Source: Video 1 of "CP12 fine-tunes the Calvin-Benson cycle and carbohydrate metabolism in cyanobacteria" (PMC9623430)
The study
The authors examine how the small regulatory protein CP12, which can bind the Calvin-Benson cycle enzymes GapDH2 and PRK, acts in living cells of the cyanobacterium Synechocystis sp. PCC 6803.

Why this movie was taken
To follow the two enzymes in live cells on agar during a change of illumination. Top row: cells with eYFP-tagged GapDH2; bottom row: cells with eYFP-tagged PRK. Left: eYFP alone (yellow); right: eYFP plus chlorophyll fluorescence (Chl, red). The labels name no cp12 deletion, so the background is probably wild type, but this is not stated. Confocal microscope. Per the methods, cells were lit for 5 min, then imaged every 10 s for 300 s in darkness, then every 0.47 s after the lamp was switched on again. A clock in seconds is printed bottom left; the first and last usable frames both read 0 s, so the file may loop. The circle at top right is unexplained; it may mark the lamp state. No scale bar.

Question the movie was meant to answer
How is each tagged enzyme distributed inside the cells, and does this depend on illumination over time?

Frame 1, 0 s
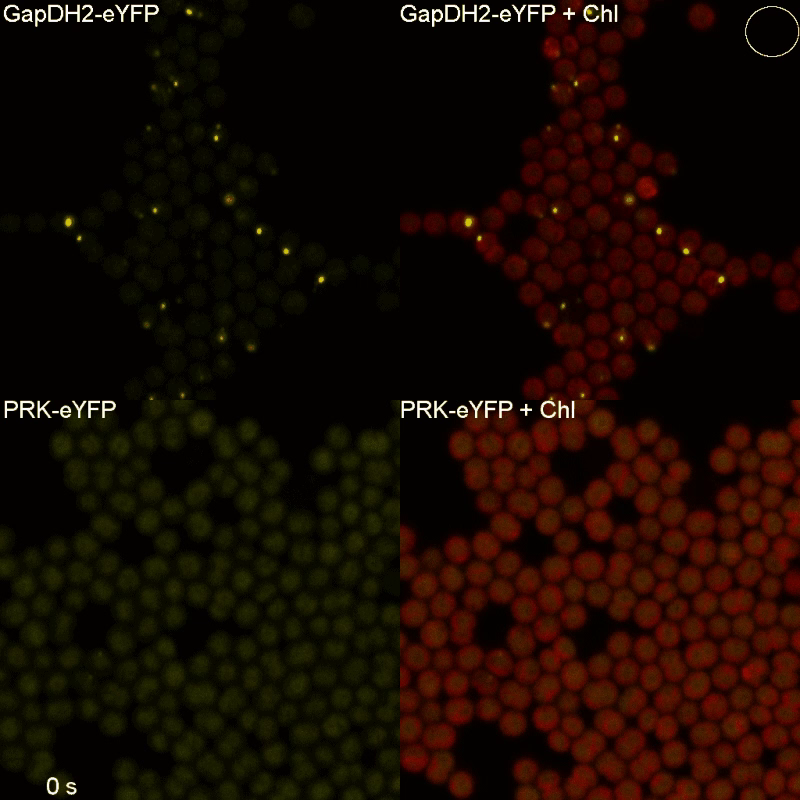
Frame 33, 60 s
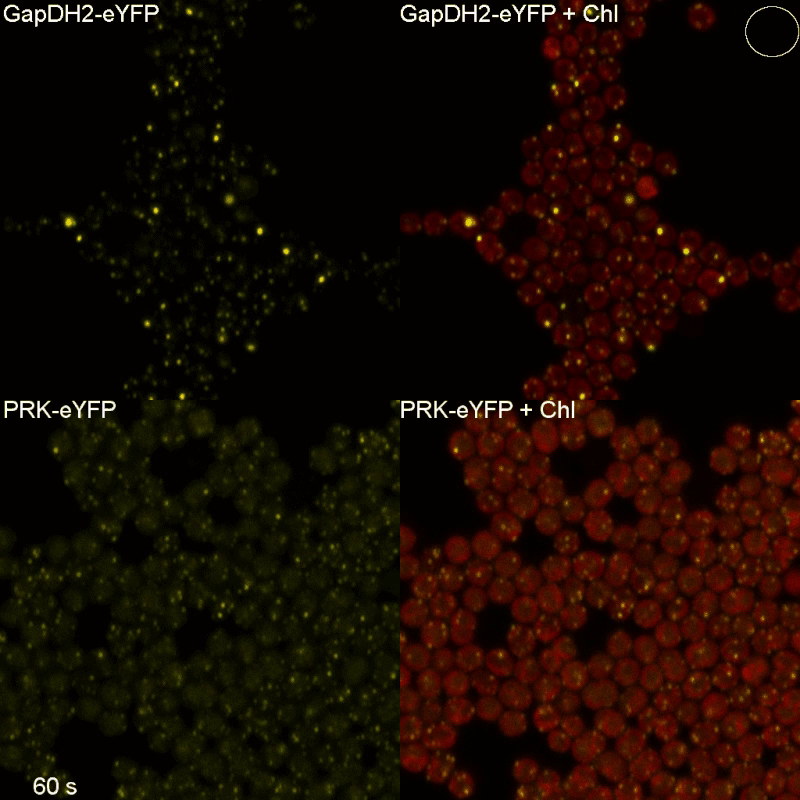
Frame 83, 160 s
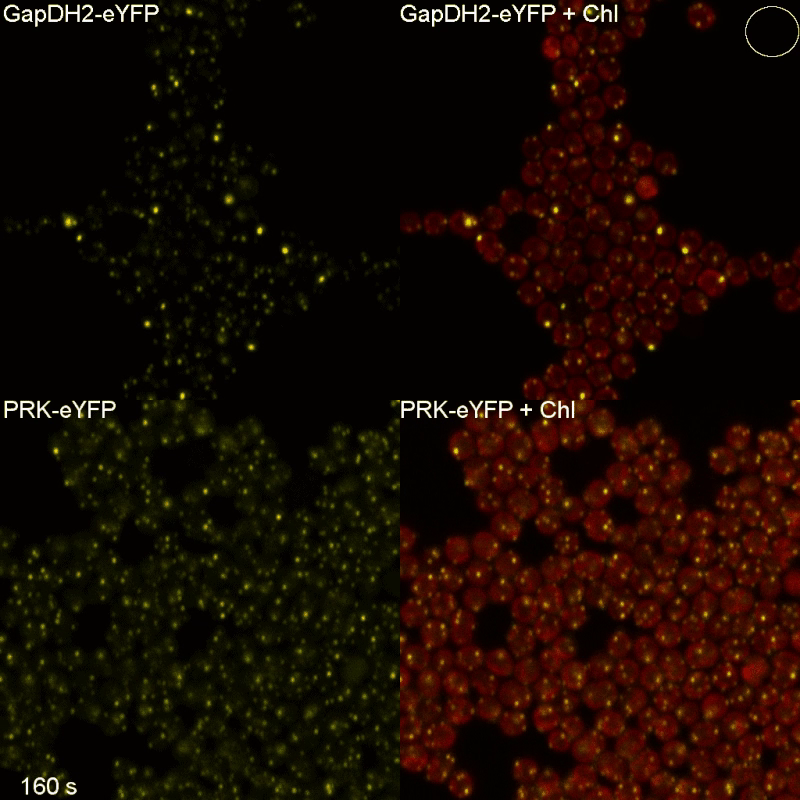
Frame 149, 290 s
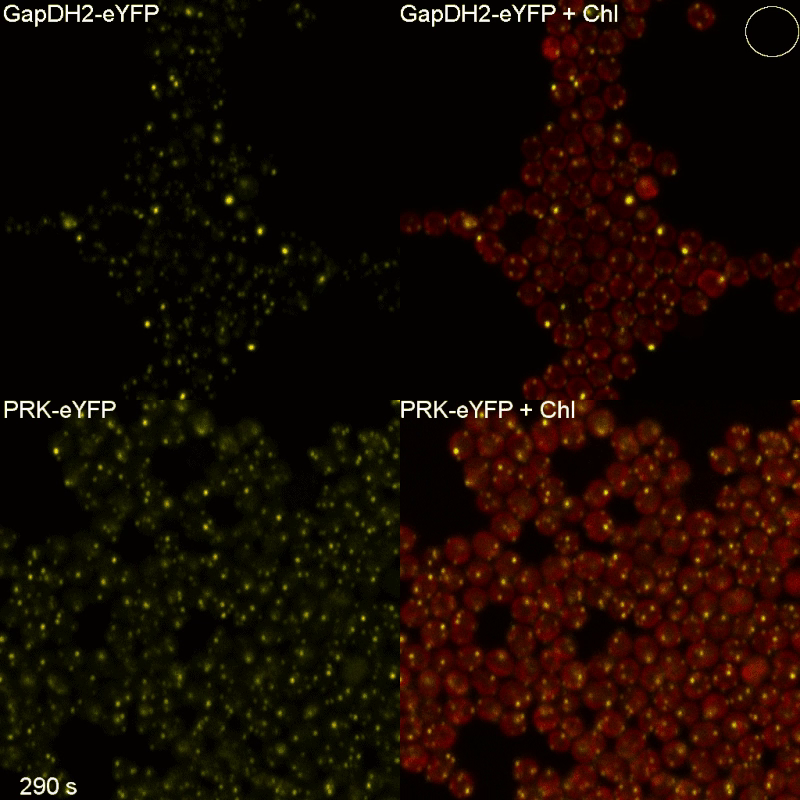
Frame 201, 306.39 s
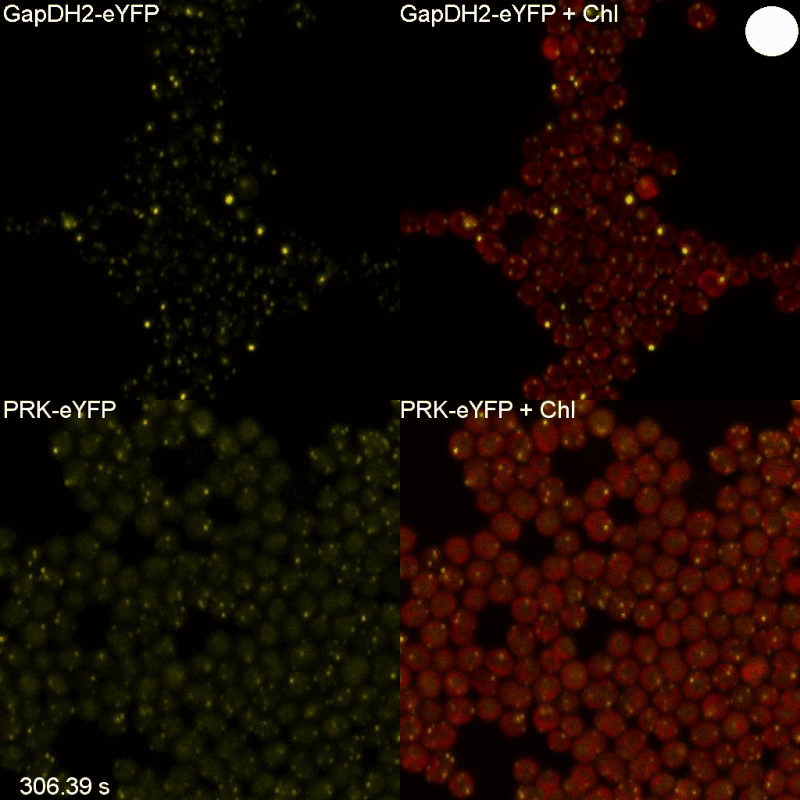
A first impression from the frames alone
More intense GapDH2 spots are present after 5 min of pre-illumination than after 49 s of renewed light. Seen: nearly twenty intense spots at 0 s, most still bright at the end of darkness, but only about three prominent at 349 s. The methods say the cells had been lit for 5 min before 0 s, so if light simply empties these spots the first image should hold fewer, not more. Possible explanations (inference): clustering began in the seconds before the first image and these are the fastest nucleating sites; the earlier lamp light was weaker than lamp plus rapid scanning; long light lets spots re-form; or a focus change hides some of them late on. Rim sharpness did not change during the second light period, so focus does not easily explain the loss there.

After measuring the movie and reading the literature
Steady light leaves clusters that renewed light dissolves
In one colony of about 100 cyanobacterial cells, 27 clusters of the enzyme GapDH2 were visible after five minutes of lamp light, yet after a dark spell 49 seconds of renewed light, with much more frequent laser imaging, left 23 of those 27 weaker than at the start; why the two light periods differ is untested.

What cannot be tested comes first: this is one colony in one movie, with no lamp-only second light period, no later time point and no mutant movie. The cause of the difference described here is therefore open.

What is seen is clear. After five minutes under the lamp, 19 GapDH2 spots stand well above the diffuse signal; 105 do so at the end of darkness and 8 after 49 s of renewed light. Correcting for a 25% fall in field signal raises 8 only to 9. Followed singly, 23 of 27 first-image spots end weaker than they began. Drift is under half a pixel and chlorophyll texture nearly unchanged, though one edge measure rises slightly. The closing '0 s' frames copy the opening ones.

Are these spots older than the dark period? Many probably are, not all. Sixteen of 27 already exceed half, and 13 exceed 77%, of their dark level at 0 s; the other 11 at least doubled later. Fig. 1A supports the reading: spots are common in GapDH2 cells fixed in steady light and nearly absent without cp12. That the live spots need CP12 is inferred. Against it, Fig. 6D shows almost no clustering at 125 umol. They also seem slower to dissolve, but with size matched the evidence is thin: 19.0 against 15.6 s, p=0.018, and 0.076 without two non-dissolving spots. The four assignable survivors of six sit in cells with extreme chlorophyll, so they may be aggregates or sick cells.

Why does the second light period remove more? Methods describe lamp light alone first, then lamp plus an image every 0.47 s, about 21 times more scans than in darkness. Added actinic light is the most economical cause, but Fig. S10 shows the NAD(P)H pool already flat between 60 and 125 umol, which speaks against a large effect. A transient over-reduction after darkness is the main alternative; no re-formation is seen. Bleaching is at most a contributor, because diffuse signal recovers as spots vanish and PRK is stable.

The paper already shows this: Fig. 1B is the same colony, Fig. 1C starts near 0.18 and Fig. 1D ends near zero, while the text calls light cells homogeneous. Independent proteomics finds CP12's C-terminal, GapDH-binding pair only 59% reduced in light.

Verdict: observation confirmed, already displayed, undiscussed, cause unknown. Test: after darkness give lamp light for 49 s or 300 s, each followed by a single image.

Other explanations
1. Clusters formed in the seconds before the first image. Against: 13 of 27 already >77% of dark level; steady-light-fixed cells have spots. For: 11 of 27 were below half and kept growing; the lamp-off to scan gap is not documented. About 0.15 for the bright spots.
2. Induction undershoot: light after darkness over-reduces CP12 for a time, then some spots re-form. For: present after 5 min of light, gone after 49 s. Against: no re-formation seen in 49 s; spots still falling at the end (non-survivor mean 6.1 at 45 s, 5.7 at 49 s). About 0.25.
3. Dissolution simply unfinished after 5 min. Against: 23 of 27 fall below their own 0-s level within 49 s. About 0.05 unless the earlier light was weaker.
4. Selective bleaching by fast scans. For: GapDH2 field falls 25%. Against: diffuse median recovers 4.5 to 9.5 as spots vanish; PRK field stable; correction does not restore counts. About 0.05 as main cause; a contribution is likely.
5. Focus shift: about 0.07; mean texture and drift unchanged, edge percentile slightly changed, single plane.
6. Aggregates or unhealthy cells: fits the 4 assignable survivors only.

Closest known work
PMC9623430 (opened): nearest; same colony, displays and plots the inequality without discussing it. Left as new: only the spot-by-spot tracking and the naming of the mismatch.
PMC13214033 (opened): CP12 C-terminal pair 59.4% reduced in light, 17.2% in dark, in Synechocystis. Same: an oxidised CP12 pool in light. Differs: bulk proteomics, no imaging or light-dark-light sequence.
PMC3906501 (opened): review; pea complex dissociates in under 1 min in high light and re-forms within 1 min of low light. Same: graded by light. Differs: plant, no spots.
PMC12500658 (opened by keyword): follow-up metabolome, only cites the complexes.
PMC9514657 (opened by keyword): no match for GFP/YFP/foci/microscopy/localisation.

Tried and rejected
Loop end as a repeat: same frames, rejected. Bleaching as sole cause: rejected. Focus: raw rim sharpness is confounded by eYFP in the red channel; on red minus green the mean gradient is unchanged, the edge percentile rises slightly. Colony-edge enrichment of first-frame spots: p=0.11, dropped. 'Old spots are intrinsically slower to dissolve': weakened; p=0.018 with size matching, 0.076 without the two survivors in that class. 'First-image spots are mostly older than darkness': narrowed to 16 of 27. Orange or white tint of late spots: unexplained, not used. A check ran out of memory; a check asked for a page that does not exist.

